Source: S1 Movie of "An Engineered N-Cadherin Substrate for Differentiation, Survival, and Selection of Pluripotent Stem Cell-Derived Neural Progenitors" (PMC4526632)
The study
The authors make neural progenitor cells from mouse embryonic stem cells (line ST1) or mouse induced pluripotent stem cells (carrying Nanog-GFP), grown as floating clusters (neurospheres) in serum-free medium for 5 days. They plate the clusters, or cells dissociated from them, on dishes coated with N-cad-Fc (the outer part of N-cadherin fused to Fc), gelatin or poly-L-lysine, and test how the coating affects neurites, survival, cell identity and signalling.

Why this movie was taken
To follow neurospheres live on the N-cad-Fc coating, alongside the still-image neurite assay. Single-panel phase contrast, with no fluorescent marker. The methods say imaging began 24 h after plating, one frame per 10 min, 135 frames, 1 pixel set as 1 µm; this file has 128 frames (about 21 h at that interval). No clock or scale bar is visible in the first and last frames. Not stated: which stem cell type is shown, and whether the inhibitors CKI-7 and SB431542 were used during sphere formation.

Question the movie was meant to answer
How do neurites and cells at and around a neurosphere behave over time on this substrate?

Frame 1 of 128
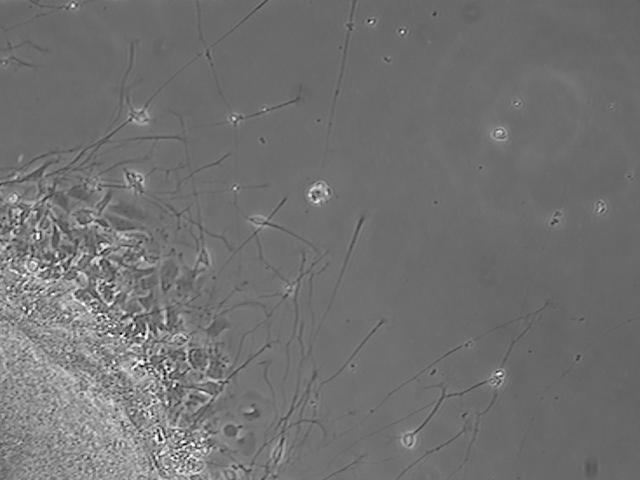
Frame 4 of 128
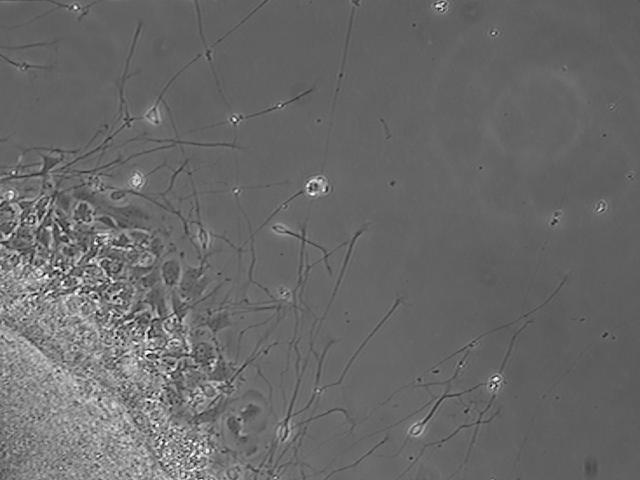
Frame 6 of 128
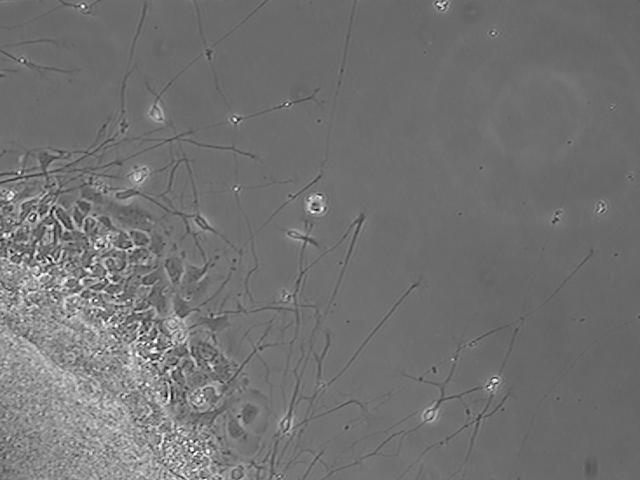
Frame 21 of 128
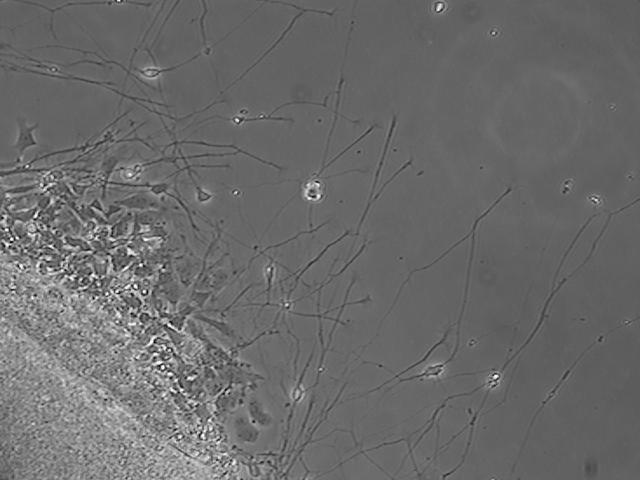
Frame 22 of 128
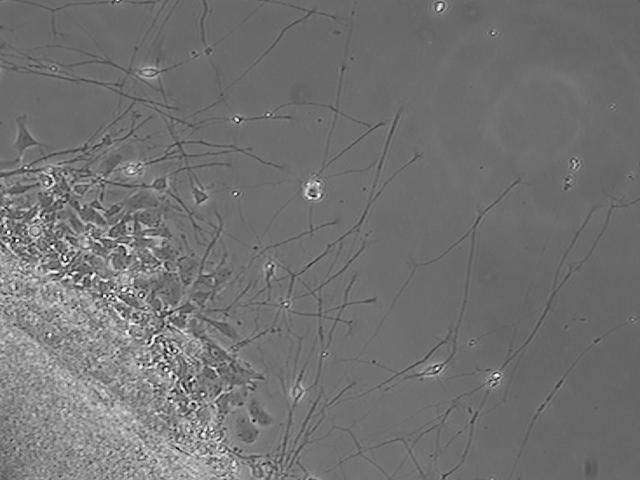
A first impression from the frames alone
The large rounded body first drifts toward the sphere for about 11 h, then reverses when the apron reaches it. SEEN: from frame 1 to about frame 66 the body moves toward the sphere by roughly 7% of the field width. After the apron meets it (about frames 66-73) it moves outward with the margin by roughly 10% of the field width. The bright distant neuron stays put over frames 1-72, so stage drift does not explain the inward leg. My notes recorded small shifts but not this two-phase path. INFERENCE: neurites touching the body may draw it inward (tension or rearward surface flow), until the spreading sheet takes over and pushes it. It would then be a natural sensor of two opposing forces.

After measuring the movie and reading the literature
Loose cell clump slips inward, then out
One loose clump of rounded cells near a neurosphere shows no net movement toward it for over five hours, comes off a neurite, slips toward the sphere for nearly seven hours, and moves outward after spreading cells reach it; what moves it was not tested.

No cause can be assigned: the deciding tests (cutting neurites, beads, a viability stain, a second movie) cannot be run here, and the count is one body in one movie.

Near a neurosphere spreading on N-cadherin-Fc sits a bright, multi-lobed body about 24 px across that looks like a clump of rounded, probably dead cells. The first reader saw it drift toward the sphere for about 11 h and reverse when the spreading cells arrived. Tracking in all 128 frames supports the in-then-out path and its size: about 50 px in by frame 73 and about 54 px out by frame 128. Stationary references exclude stage drift.

The inward leg needs correcting. In the first 33 frames, about 5.5 h, there is no inward drift: the body jitters, makes an 18 px excursion and returns, and ends slightly farther out. Between frames 33 and 34 it comes off a neurite and lands 17 px away among others. That one step is about a third of the inward leg, and frame 34 is unusually dim, so a disturbance may have helped. Only then does it glide inward at about 1 px per frame until frame 74. The glide passes a test corrected for picking the best window (p=0.015-0.03, including the jump) but not with 8-frame blocks (p=0.12). Over frames 34-57 the body moves 23 px in while the surrounding texture sums to about zero, although their steps partly correlate (0.48).

Apron contact precedes reversal: the front closes to about 14 px by frame 60, a small cell touches at about frames 67-69, and the fitted turn is frame 74. Outward motion is stepwise, with none net over frames 82-100. Apron texture and body travel similar distances (49 and 54 px), but their steps correlate weakly (0.22), so pushing and carrying cannot be separated. The margin eventually passes the body.

The best reading is serial passive handling: held by one neurite, released, shifted among others, then moved by cells. Tension, zippering, surface transport or tethered jitter could each supply the glide. Of 5 other tracked objects, 1 moved inward in the same frames and 4 did not, so this is no general inward stream. A sensor of two opposing forces goes beyond the data: the legs follow each other and no load is measured.

The paper cites the movie only for neurite growth; Figs 1-5 were viewed and none tracks such a body. Rearward N-cadherin bead movement and tension in explant axon networks are known. What remains is one ordinary example.

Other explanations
1. Random jitter or convection of a tethered body, probability 0.25 for the inward leg. For: no net motion in frames 1-33, large single steps, straightness 0.39, p=0.12 with 8-frame blocks. Against: p=0.015-0.03 after correcting for window choice, though that window includes the 33->34 jump.
2. A disturbance knocked it off at 33->34, 0.3 for that step only. For: frame 34 is dim (97 against 104) with raised frame difference, as around frames 4-5 and 20-21. Against: other objects shift <=5 px at that step, and it does not explain frames 35-74.
3. The body crawls on its own processes, 0.1. Against: no lamella seen; fine processes cannot be excluded.
4. Stage drift or focus, <0.02: excluded by references.
5. The sheet pushes it out rather than carrying it, 0.35. For: contact precedes reversal; similar distances. Against: plateau in frames 82-100, and the margin overtakes it. Step correlation 0.22 does not separate pushing from carrying.
6. Sensor of two opposing forces at once, 0.05: no load measured; the legs are sequential.

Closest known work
Nearest opened: PMC6946565: N-cad-Fc-coated 1 um beads on growth cones move rearward with actin flow at 0.12 um/s. Same: object moving rearward on neurons, N-cadherin setting. Differs: growth cone, tiny bead, about 70 times faster than the 6 um/h here, no cell sheet; binding of the body here is unknown.
PMC5478281 (opened): axon shafts in explant cultures zipper and unzipper by adhesion against tension; explant contraction pulls the network. Differs: tracks the strands, not a loose body.
PMC6275320 (opened): review; beads bound to axons move with the axonal framework, forward. Differs in direction.
PMC5299216 (abstract only): retrograde bead transport on fibroblast lamellipodia.
Left as new: only the description of one cell-sized clump going in and then out around one neurosphere; no mechanism. No matching report was found, but the search matches titles and abstracts only.

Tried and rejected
Stage drift: rejected. Smooth 11 h inward drift: rejected, none before frame 33. Inward motion common to all debris: rejected, 1 of 5 others. Body carried by a net contraction of its surroundings: not supported, texture sum +1 px against -23 px for frames 34-57, though steps correlate 0.48. Unreliable and unused: template tracks of the dot at (402,30) and the speck at (323,164); debris track after about frame 50. First gap measure saturated at 11 px because the body is masked; fixed-ray front spiked after frame 104; both replaced by the flank front, whose frame 112 value is bad and ignored.

